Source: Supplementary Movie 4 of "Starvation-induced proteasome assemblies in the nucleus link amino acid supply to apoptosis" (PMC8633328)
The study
The authors deprive cultured mammalian cells of nutrients, follow where the proteasome (the cell's main protein-degrading complex) is located, and test how its distribution responds to changes in the cell's surroundings.

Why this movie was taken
It is one of several live tests of abrupt physico-chemical changes. Human lung fibroblasts (IMR90) stably express PSMB4-GFP, a tagged subunit of the proteasome's catalytic particle (green). They were kept for 8 h in HBSS, a salt solution with glucose as the only nutrient, then given HBSS containing 0.03% Triton X-100, a detergent that permeabilises membranes, and 50 µg/ml propidium iodide, a dye that stains DNA once it can enter the cell (taken to be the red signal). Single panel, live fluorescence microscopy. The printed clock runs from 00:00 to 02:13, read here as minutes:seconds although labelled "s"; 20 frames, so about 7 s apart if evenly spaced. No scale bar; exact moment of detergent addition not stated.

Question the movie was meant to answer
Does the distribution or intensity of the tagged proteasome change during detergent treatment, and how does the timing of any change compare with that of the propidium iodide signal?

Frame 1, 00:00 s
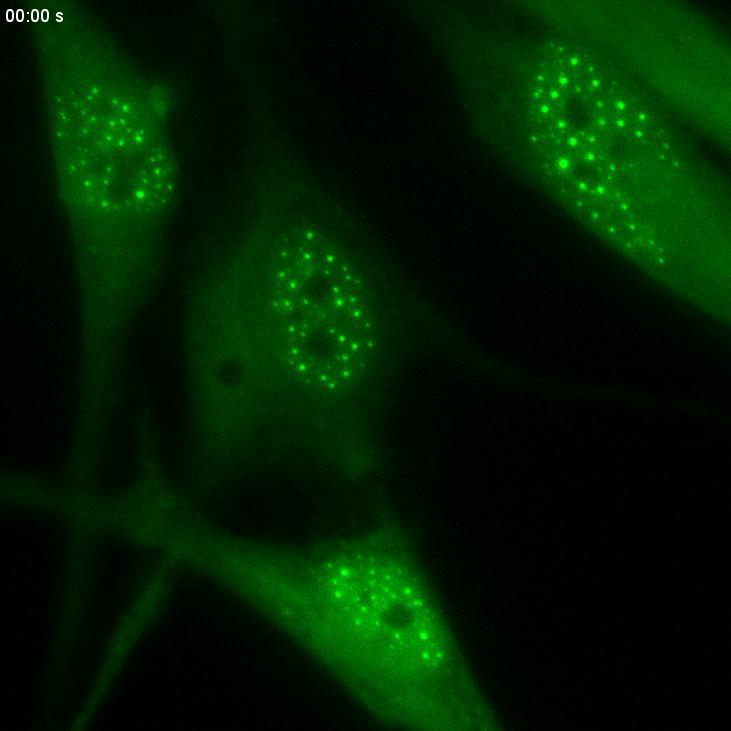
These human fibroblasts have gathered part of their nuclear proteasome into dozens of small, round foci after 8 h without amino acids. PSMB4 belongs to the 20S catalytic core, which joins regulatory caps to degrade mostly ubiquitin-tagged proteins and recycle their amino acids. In well-fed cells, proteasomes are usually spread diffusely through nucleus and cytoplasm. Here the four nuclei in view are studded with PSMB4-GFP foci, while the cytoplasm keeps a smooth signal with almost none. The foci spare the dark nucleoli, so they form in the nucleoplasm. A substantial diffuse pool remains around them. Without a pre-starvation frame, this movie cannot itself show that starvation made the foci; other work links such foci to nutrient stress and ubiquitin-dependent condensation.

Propidium iodide has not visibly stained any nucleus, so the membranes still appear to exclude the dye, although detergent may already be present. Triton X-100 should breach this barrier, letting ions and small molecules exchange and soluble proteins escape. Foci held by weak, reversible contacts would probably dissolve as their surroundings change, whereas solid aggregates should persist. Dye entry provides a clock, though nuclear staining also takes time to build up and may lag the first leak.

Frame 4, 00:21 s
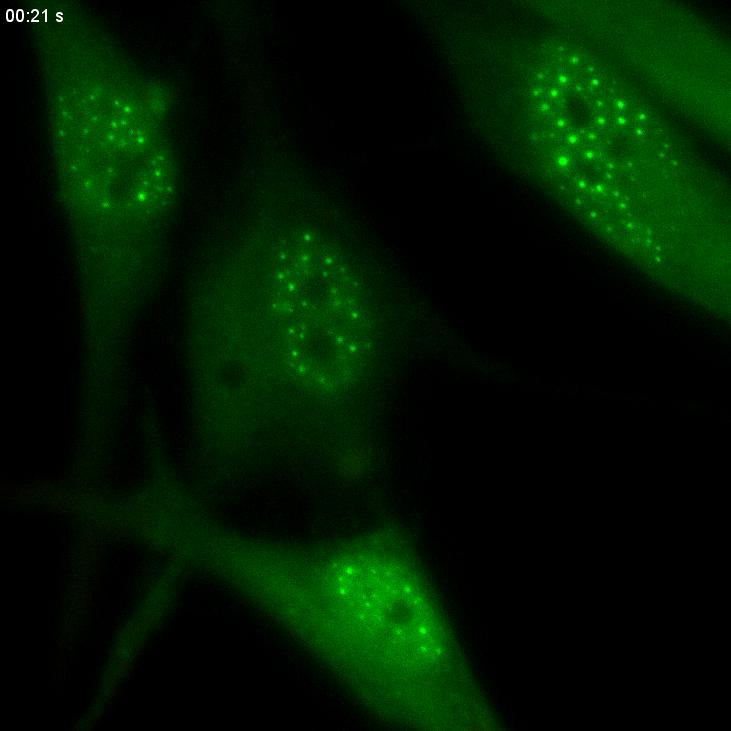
The thin processes are the first parts of these fibroblasts to lose their barrier, and the foci may be starting to give up proteasomes, but unevenly. At 21 s the processes have dimmed in PSMB4-GFP and carry a first, barely visible trace of propidium iodide, as expected where there is much membrane around little volume. The larger cell bodies keep most of their diffuse proteasome, arguing against wholesale leakage.

The central, left and lower nuclei show fewer distinct foci, the smaller ones fading most, while the upper-right nucleus keeps nearly all of its foci in the same arrangement. In the lower nucleus the remaining foci sit in a relatively bright diffuse haze, as expected if particles were exchanging back into the nucleoplasm. Focus shifted during this interval, however, and could hide small foci, so dissolution is only tentative.

No nucleus has visibly stained with propidium iodide. The dye also binds RNA, and the RNA-rich nucleoli remain dark, so little has yet reached the nuclear interior. If the fading is real, small foci would probably go first because they hold less material and have more surface for their volume; an early leak of ions and small molecules through the processes could be the trigger.

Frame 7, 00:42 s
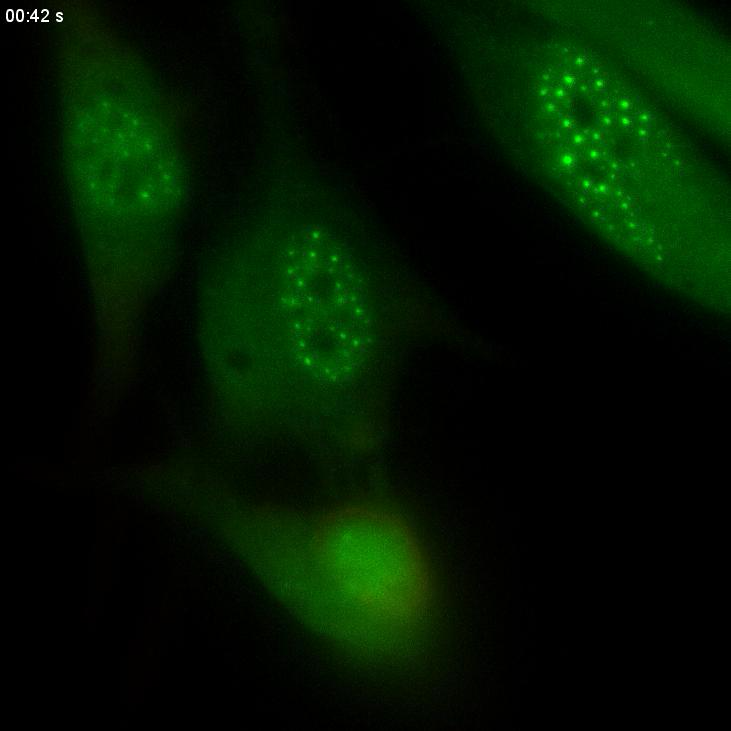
The lower fibroblast is losing membrane integrity, and its nuclear foci disperse while only a trace of dye has reached its cytoplasm. By 28 s faint propidium iodide lies in its thin processes and the adjoining end of its body, and only a few PSMB4-GFP foci remain, at the end of the nucleus away from that dye. By 35 s the foci are almost gone, leaving a bright, diffuse nuclear pool, and dye begins to mark the nearest nuclear edge; by 42 s it outlines the whole nucleus. Proteasomes thus seem to disperse locally rather than escape first, perhaps as ions and small molecules re-equilibrate. The thin processes lose their proteasome yet still hold faint dye in the same place, so they empty rather than retract. The body itself shifts and blurs, which could hide late foci and the nucleolus.

The left cell follows more slowly: dye has entered its tail by 35 s, while most foci are still distinct, and they dim by 42 s. The central nucleus keeps its foci although a trace of dye is now in its cytoplasm, and its foci sharpen again at 35 s, so its earlier fading was probably partly focus. The upper-right nucleus keeps its foci, with no dye. Such cell-by-cell timing fits uneven permeabilisation.

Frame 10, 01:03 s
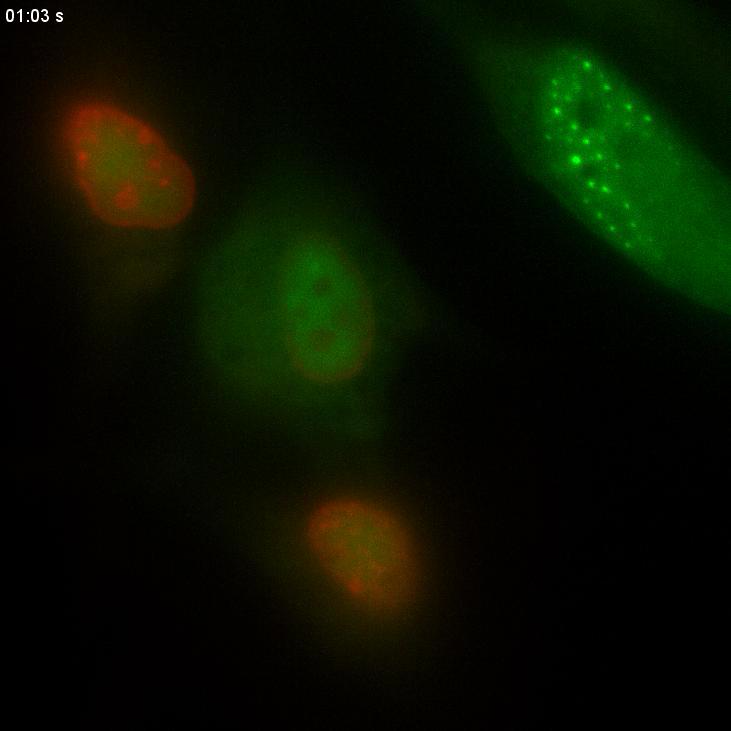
The central fibroblast now gives the clearest sequence: its proteasome foci dissolve before propidium iodide stains the nucleus strongly, although faint dye is already in its cytoplasm. Its PSMB4-GFP foci dim by 49 s, are nearly gone by 56 s and have given way to a smooth nucleoplasmic signal by 63 s, when the dye only faintly marks the nuclear rim and nucleoli. The nucleoli stay outlined throughout, so defocus cannot explain the loss. The diffuse nuclear level hardly falls meanwhile, whereas the cytoplasm beside the nucleus loses about a fifth of its signal between 49 and 63 s: the foci dispersed inside a nucleus that still held its proteasome. This favours assemblies held by weak, reversible contacts, probably undone as the first leaks alter ions or dilute small molecules.

The left cell's foci are gone by 49 s, when dye marks only part of its nuclear edge; by 63 s dye fills patches that are probably RNA-rich nucleoli. The left and lower cells have lost most of their cytoplasmic proteasome, while a weakened nuclear pool remains; the nuclear envelope probably slows the escape of such large complexes.

The upper-right nucleus is not visibly stained, but about a quarter of its foci have faded since 42 s, while its neighbour loses over half of its diffuse proteasome signal.

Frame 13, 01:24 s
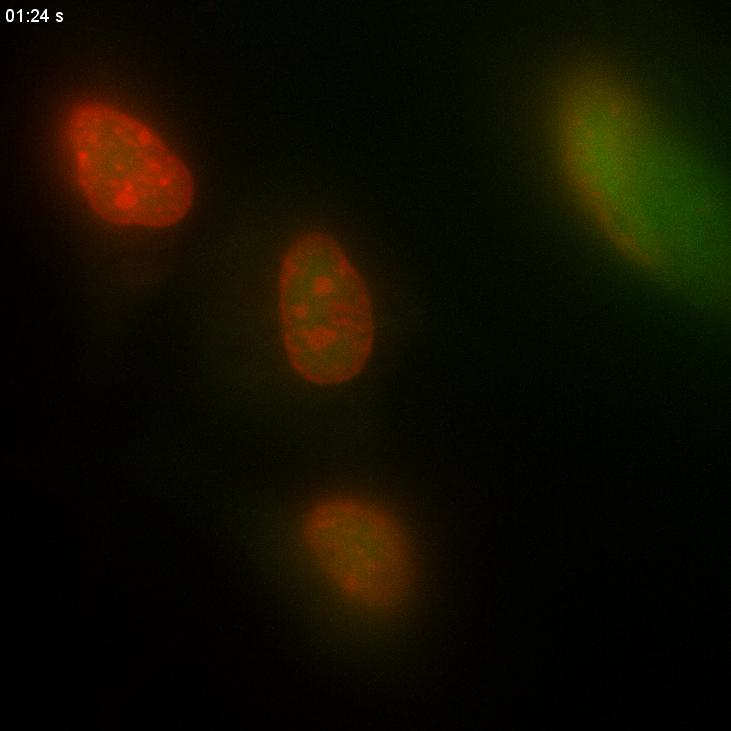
The last intact fibroblast now goes through the same sequence, so all four nuclei have lost their proteasome foci. In the upper-right nucleus the PSMB4-GFP foci become fewer and much dimmer by 70 s, when propidium iodide first shows as a trace along one nuclear edge. By 77 s they are all but gone as dye brightens that edge, and by 84 s the stain is stronger and the diffuse proteasome is falling. Fading had begun before any dye was detectable in this cell. This cell blurs as it goes, so the exact moment the last foci vanish is less certain than in the central cell.

The central fibroblast shows what follows dispersal: its cytoplasmic and nuclear proteasome both drain between 63 and 84 s, the nucleus only a few seconds behind, consistent with an envelope that slows escape rather than prevents it. Dye now fills the same nucleoli that excluded PSMB4-GFP, supporting binding to nucleolar RNA. Because each cell dims on its own schedule, and the upper-right cell held its diffuse signal until 70 s under the same illumination, leakage explains the loss better than photobleaching. Dispersal thus precedes the bulk loss of proteasomes.

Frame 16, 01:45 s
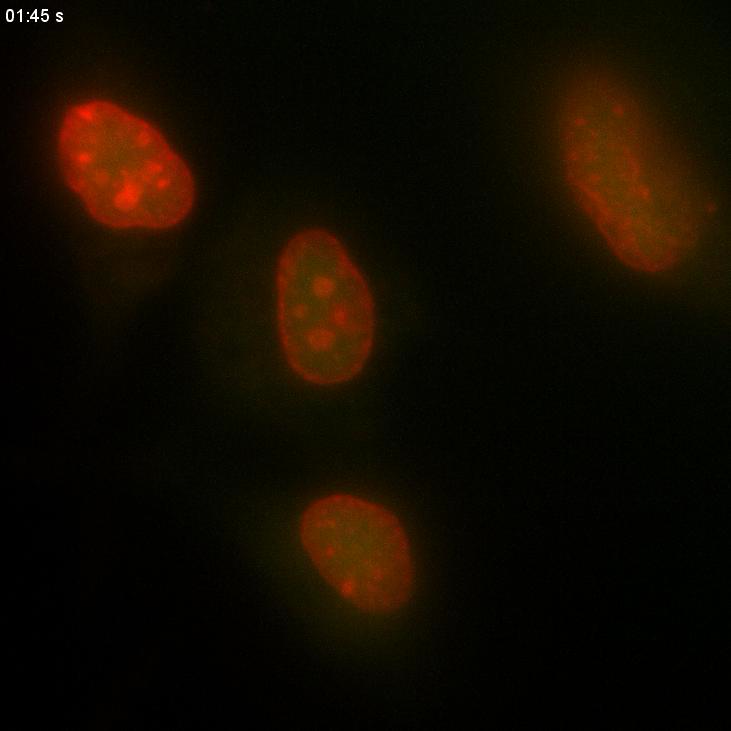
The upper-right fibroblast empties its remaining soluble proteasome very quickly once its membrane fails. Diffuse PSMB4-GFP in and around its nucleus falls from 77 s, most is gone by 91 s, and little is left by 105 s. Propidium iodide meanwhile extends from the nuclear edge into the interior. The loss in this one cell, while its neighbours change little, again points to leakage through permeabilised membranes.

At 105 s a focus change sharpens the propidium iodide image of this nucleus and the lower one, but the proteasome image of both is still blurred. Neither shows PSMB4-GFP foci, yet the earlier doubt that blur hid late foci in these two cells is not settled, and foci that dispersed and then leaked out would look the same by now. The discrete spots now visible carry propidium iodide, not proteasome, and probably mark nucleoli or compact chromatin.

The other three nuclei keep only a faint signal in the proteasome channel, which has nearly stopped falling; it may be particles still held by chromatin or the envelope, or a background that was never proteasome. DNA and nucleolar RNA remain in place, so nuclear architecture outlasts the foci.

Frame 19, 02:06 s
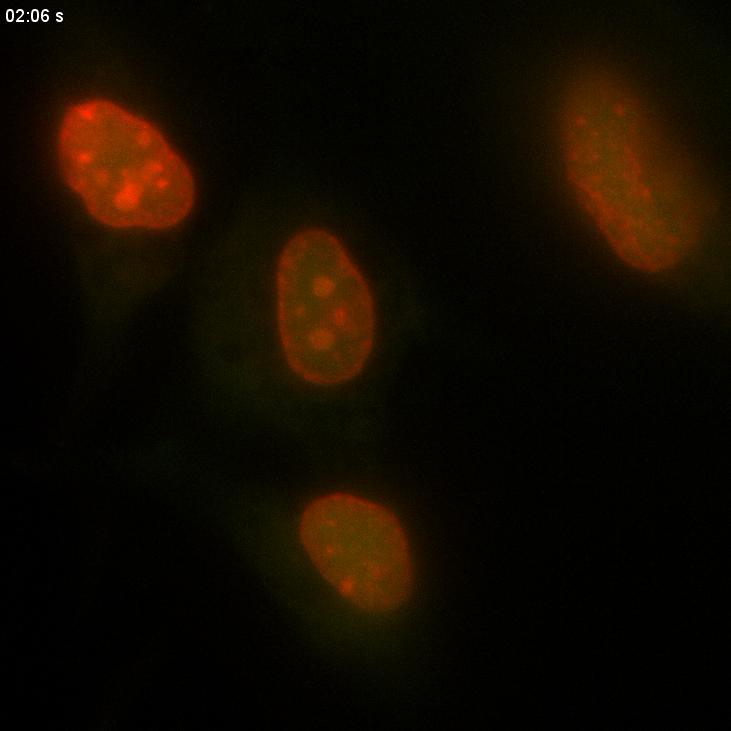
The permeabilised fibroblasts have reached a near-steady state. Each nucleus keeps its shape and its propidium iodide pattern at the edge and in the internal spots, so the dye has largely finished equilibrating with accessible nucleic acid.

No PSMB4-GFP foci re-form. From 112 s the proteasome image of the lower nucleus is sharp too, and it contains no foci, so blur is not hiding any there now; the upper-right nucleus is still partly blurred. Absence fits assemblies that needed a concentrated, intact cell interior, although with so little proteasome left inside, re-formation would hardly be expected.

The faint residual PSMB4-channel signal holds or rises slightly, making the central and lower cell bodies and the left cell's tail a little easier to see. The central cell's nucleoli, which excluded PSMB4-GFP at the start, now look brighter than the nucleoplasm in this channel and match the dye pattern. New proteasome synthesis is implausible in lysed cells. The focus change explains part of the clearer outlines, and dye bleed-through or autofluorescence probably contributes, while some proteasomes may remain bound to insoluble structures. The remaining signal therefore cannot be read as a measure of retained proteasome.

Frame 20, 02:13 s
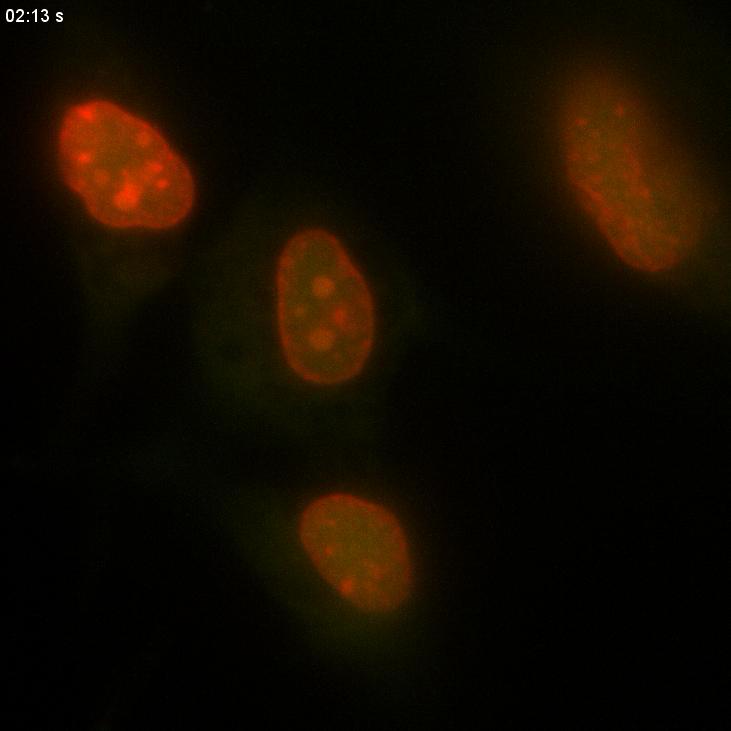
The permeabilised fibroblasts do not visibly change over these last seven seconds: nuclear outlines and propidium iodide patterns hold, and no PSMB4-GFP foci return. Chromatin and nucleolar material therefore outlast both the foci and most of the soluble proteasome. The left nucleus remains the most strongly stained although the lower nucleus showed dye first, so final brightness does not simply rank the cells by time of permeabilisation; DNA content, chromatin accessibility or focus probably contribute.

Across the movie, each cell's foci dispersed before strong nuclear dye staining, and the bulk of its nuclear proteasome was lost afterwards. In the lower, left and central cells, however, a trace of dye was already in the cytoplasm or processes while foci were still present, so dispersal preceded nuclear staining rather than the first membrane leak; in the upper-right cell fading began before dye was detectable. That order argues against stable, insoluble aggregates and favours weakly held assemblies, sensitive to dilution or ionic change. Detergent could also disrupt such contacts directly. Without a detergent-free control here, the trigger stays unresolved.

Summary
After 8 h in amino-acid-free HBSS, these fibroblasts hold part of their nuclear proteasome in dozens of small foci that spare the nucleoli, within a diffuse nuclear and cytoplasmic pool (00:00). Amino-acid starvation is known to form such foci, containing ubiquitin-tagged proteins and RAD23B [PMC11911490]. They are thought to be condensates held by weak, reversible contacts, so they should depend on the concentrated, enclosed cell interior. As detergent breaches the membranes, each cell goes through a similar sequence on its own schedule. In three of the four, a trace of propidium iodide enters processes and cytoplasm first. Foci disperse into a smooth nucleoplasmic pool, dye outlines the nucleus, and the soluble proteasome leaks away, from the thin processes and cytoplasm slightly ahead of the nucleus. The lower cell loses its foci by about 35 s, the left cell by 49 s, the central cell by 56–63 s and the upper-right cell by about 77 s. Dye then fills nuclear edges and probable nucleoli. By 02:13 the nuclei keep their shape and dye pattern, but no foci return and little proteasome signal remains.

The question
The distribution and intensity of PSMB4-GFP both change, and the movie shows this clearly. Foci are present at 00:00, persist in the central and upper-right nuclei at 00:42, and are absent from all four nuclei by 01:24. Most diffuse signal is lost by 01:45. On timing, foci vanish before strong nuclear dye staining in every cell, best seen in the central cell (49–63 s), whose nuclear proteasome level is still nearly unchanged. They do not clearly precede the first dye: faint dye is already in the lower cell at 28 s, the left cell's tail by 35 s and the central cytoplasm by 42–49 s, with foci still present. Only in the upper-right cell does fading (from 56 s) start before dye is detectable (70 s). The addition time is unknown and frames are 7 s apart. In another movie of this study, foci disperse in low-salt buffer and re-form when salt returns, with the diffuse nuclear pool still there, so a change in ions or osmolarity can be enough. This movie cannot say whether that, dilution or detergent itself acted here.

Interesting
Nuclear proteasome lags cytoplasmic proteasome by only a few seconds: at 56–63 s the central cell's cytoplasm is dimming while its nucleus has barely changed. The envelope may slow these large complexes, or chromatin may bind some. I am fairly sure of the order, unsure of the cause. Digitonin, which largely spares the envelope, combined with free GFP and dextrans as size references, would test this.

Probable nucleoli and nuclear shape survive while proteasome foci dissolve. Nucleoli may be held by stronger or RNA-scaffolded contacts. I am confident that the structures persist, moderately confident that they are nucleoli, since propidium iodide binds both DNA and RNA. A tagged nucleolar protein, with and without RNase, would test identity and stability.

The thin processes fail first (21–35 s): they lose proteasome and take up faint dye while staying in place, and the lower cell's last foci sit at the end of the nucleus farthest from the dye. Their large surface for little volume probably lets the leak start there and spread inward; this is a guess from few cells. Applying detergent to one process from a micropipette, with a fast ion reporter, would show whether foci dissolve as a wave.

